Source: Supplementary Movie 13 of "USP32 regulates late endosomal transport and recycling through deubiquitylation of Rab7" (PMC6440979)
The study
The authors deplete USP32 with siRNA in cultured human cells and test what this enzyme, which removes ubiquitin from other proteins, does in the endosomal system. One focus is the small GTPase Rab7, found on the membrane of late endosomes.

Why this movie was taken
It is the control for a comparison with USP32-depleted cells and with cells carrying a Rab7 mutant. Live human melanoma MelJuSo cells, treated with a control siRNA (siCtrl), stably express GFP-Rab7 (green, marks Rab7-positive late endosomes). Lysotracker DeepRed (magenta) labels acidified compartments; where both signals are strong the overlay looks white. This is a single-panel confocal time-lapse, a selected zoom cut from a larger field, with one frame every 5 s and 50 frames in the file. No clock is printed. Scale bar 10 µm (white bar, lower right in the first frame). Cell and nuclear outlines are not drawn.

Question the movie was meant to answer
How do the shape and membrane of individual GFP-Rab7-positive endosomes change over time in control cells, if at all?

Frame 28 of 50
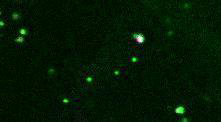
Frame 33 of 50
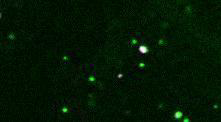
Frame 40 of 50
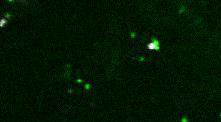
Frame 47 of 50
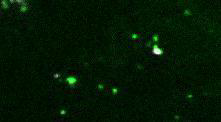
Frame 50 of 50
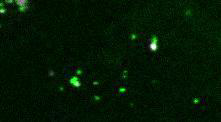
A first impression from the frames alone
Two beaded tails of similar length, each followed by a free bead near the old tip while the body moves away. Seen: a Lysotracker-poor beaded tail about 1 µm long projects in frame 36 and again, in another direction, in frame 43. In frames 37 and 44 a free bead lies within roughly 0.5 µm of the former tip, and the endosome body has shifted away from it. Established: other work links endosomal tubule scission to tension, motors, actin and ER contacts. Inference: a held tip plus retreat of the body would generate tension and could sever the neck; beading could reflect pearling. The repeat on one endosome about 35 s apart makes chance neighbours less likely but does not exclude them.

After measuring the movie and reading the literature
Beads leaving an endosome: fission or passing neighbours
Twice, a short green tail on one bright endosome is followed by a separate dot near where its tip was, but the "body backs away from a held tip" order is absent in the first frame pair of one event and untested in the other, and a dot that had apparently only rested against the same endosome left the same trace.

The claim is that one acidified, GFP-Rab7-positive endosome twice put out a beaded tail whose tip stayed put while the body moved off, leaving a free bead. Whether bead and body shared a membrane, and whether the tip was held, cannot be tested at 5 s per frame. The test that could be run, the order of movement, failed in one of two events.

The tails are real in both. In frames 36 and 43 a green, Lysotracker-poor projection reaches 1.50 and 1.80 µm from the body centre and is joined to the body at every threshold tried. Each has a single bump, barely visible in frame 43.

In event 1 the bead is not yet clearly free in frame 37: it stays about 1.2 µm from the body, remains joined at thresholds up to 80, and the body moves 0.21 µm towards the former tip. Separation comes one frame later, when the body moves 0.56 µm away. Event 2 fits better. The bead is separate at all thresholds in frame 44, the GFP total roughly balances, and no bead was detected approaching that side. But the bead lies 0.60 µm from the old tip, nearly as far as the body moved (0.69 µm), close to this endosome's upper quartile step of 0.67 µm.

The same endosome offers a mimic. A small vesicle above it in frames 18-22 seems to come to rest against it, looks like a tail, and is left behind at frame 33 as the body moves 0.68 µm away. My linking is by eye.

Across this movie 5 of 46 protrusions have a bead near the former tip in the next frame, against 0.020 after rotation. At a slightly tighter radius this is 3 of 46 and event 2 drops out, and time-shuffled matching is comparable with what is seen. Touching neighbours would also pass the rotation test. Retreat in four of five hits is partly built into the selection. Three zooms of other conditions gave no hits, with little power; Movie 9 could not be analysed.

The paper already illustrates and plots resolved buds and tubules from this movie; its tracking figure and model do not address body retreat. Bud fission from Rab7 late endosomes has been filmed at 2 s with actin markers, and motility, tension and fission are linked in a review.

Event 2 is more likely than not an ordinary fission; event 1 is undecided. Tension-driven breakage and pearling are untested, and nothing here is claimed beyond this one endosome.

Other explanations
1. Neighbour docking and leaving (about 45% for event 2, about 50% for event 1). For: a bead above the body (frames 18-22) comes to lie on its upper left (23-29), joins it by threshold at frame 32 (1.39 µm), and at frame 33 is separate, 0.44 µm from the 'tip', while the body moves 0.68 µm away. It remains near (133,36-41) to frame 50. Another bead merges in frames 18-19. Before event 1 a bright bead (149,60) nears the body in frame 34 and is gone in frame 35, while green within 1.6 µm rises from 11,799 to 14,355 and 15,812. Against: no approaching bead detected on the right before event 2. Linking at 5 s is by eye.
2. Held tip plus body retreat breaks the neck (about 8%). For: in 4 of 5 detected hits the body moves >0.2 µm away, against 22% of other protrusions (p about 0.01). Against: a bead counts as free only if it and the body part, so this is partly built in; event 1 starts the wrong way; the tip is not shown still in either event.
3. Pearling (under 10%): one bump per tail near the resolution limit; two adjacent vesicles look alike.
4. Noise or compression (under 5%): beads are 105-127 grey levels over about 21, though event 1's bead lasts only frames 37-38.

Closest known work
PMC6440979 (source; opened): same movie, Rab7 bud/tubule fission in control cells reported and plotted; no body-retreat or held-tip analysis.
PMC9274145 (opened, passages): nearest outside paper. COS-7 late endosomes with GFP/mCh-Rab7, bud fission filmed every 2 s with actin, ARP2/3, coronin 1C and ER contact. Same bud-then-vesicle readout, better markers; the passages read do not tie body retreat to fission.
PMC4071412 (review; opened, passages): abrupt endosome motility changes suggested to raise membrane tension and be linked to fission: the first reader's idea in general form.
PMC7156633 (opened, passages): kinesin-1 and microtubules needed for scission of early endosome tubules; pulling proposed. Other compartment and cell.
PMC5412567 (opened, passages): ER contacts, spastin and IST1 in endosomal tubule fission.
PMC5576516, PMC4021352 (abstract starts only): friction-driven scission; motor tension supporting fission.
Left as new: only the unproven step that body retreat from a held tip severs the neck on this endosome.

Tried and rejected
Time-shuffled null: chance bead within 0.6 µm was 0.15 (lab frame) and 0.06 (body frame), so 2-3 matches among 29 protrusions is not beyond it; this goes against a tip-specific link. Detector missed the frame 32-33 mimic and event 1's frame 36-37 step, so its counts are incomplete. First run crashed after Movie 13, repeated. Movie 9 run: 12,054 'protrusions', identical at two thresholds, median displacement 0, rejected as dominated by static objects; its weak hit rate 0.005 against 0.003 is not used. Matching this zoom into Movie 9 gave at most 0.48 at equal scale. Zeros in Movies 15-16 are not evidence of absence: mostly static or dense objects, 2 protrusions in Movie 16. GFP balance: fits event 2, fails event 1, noisy.

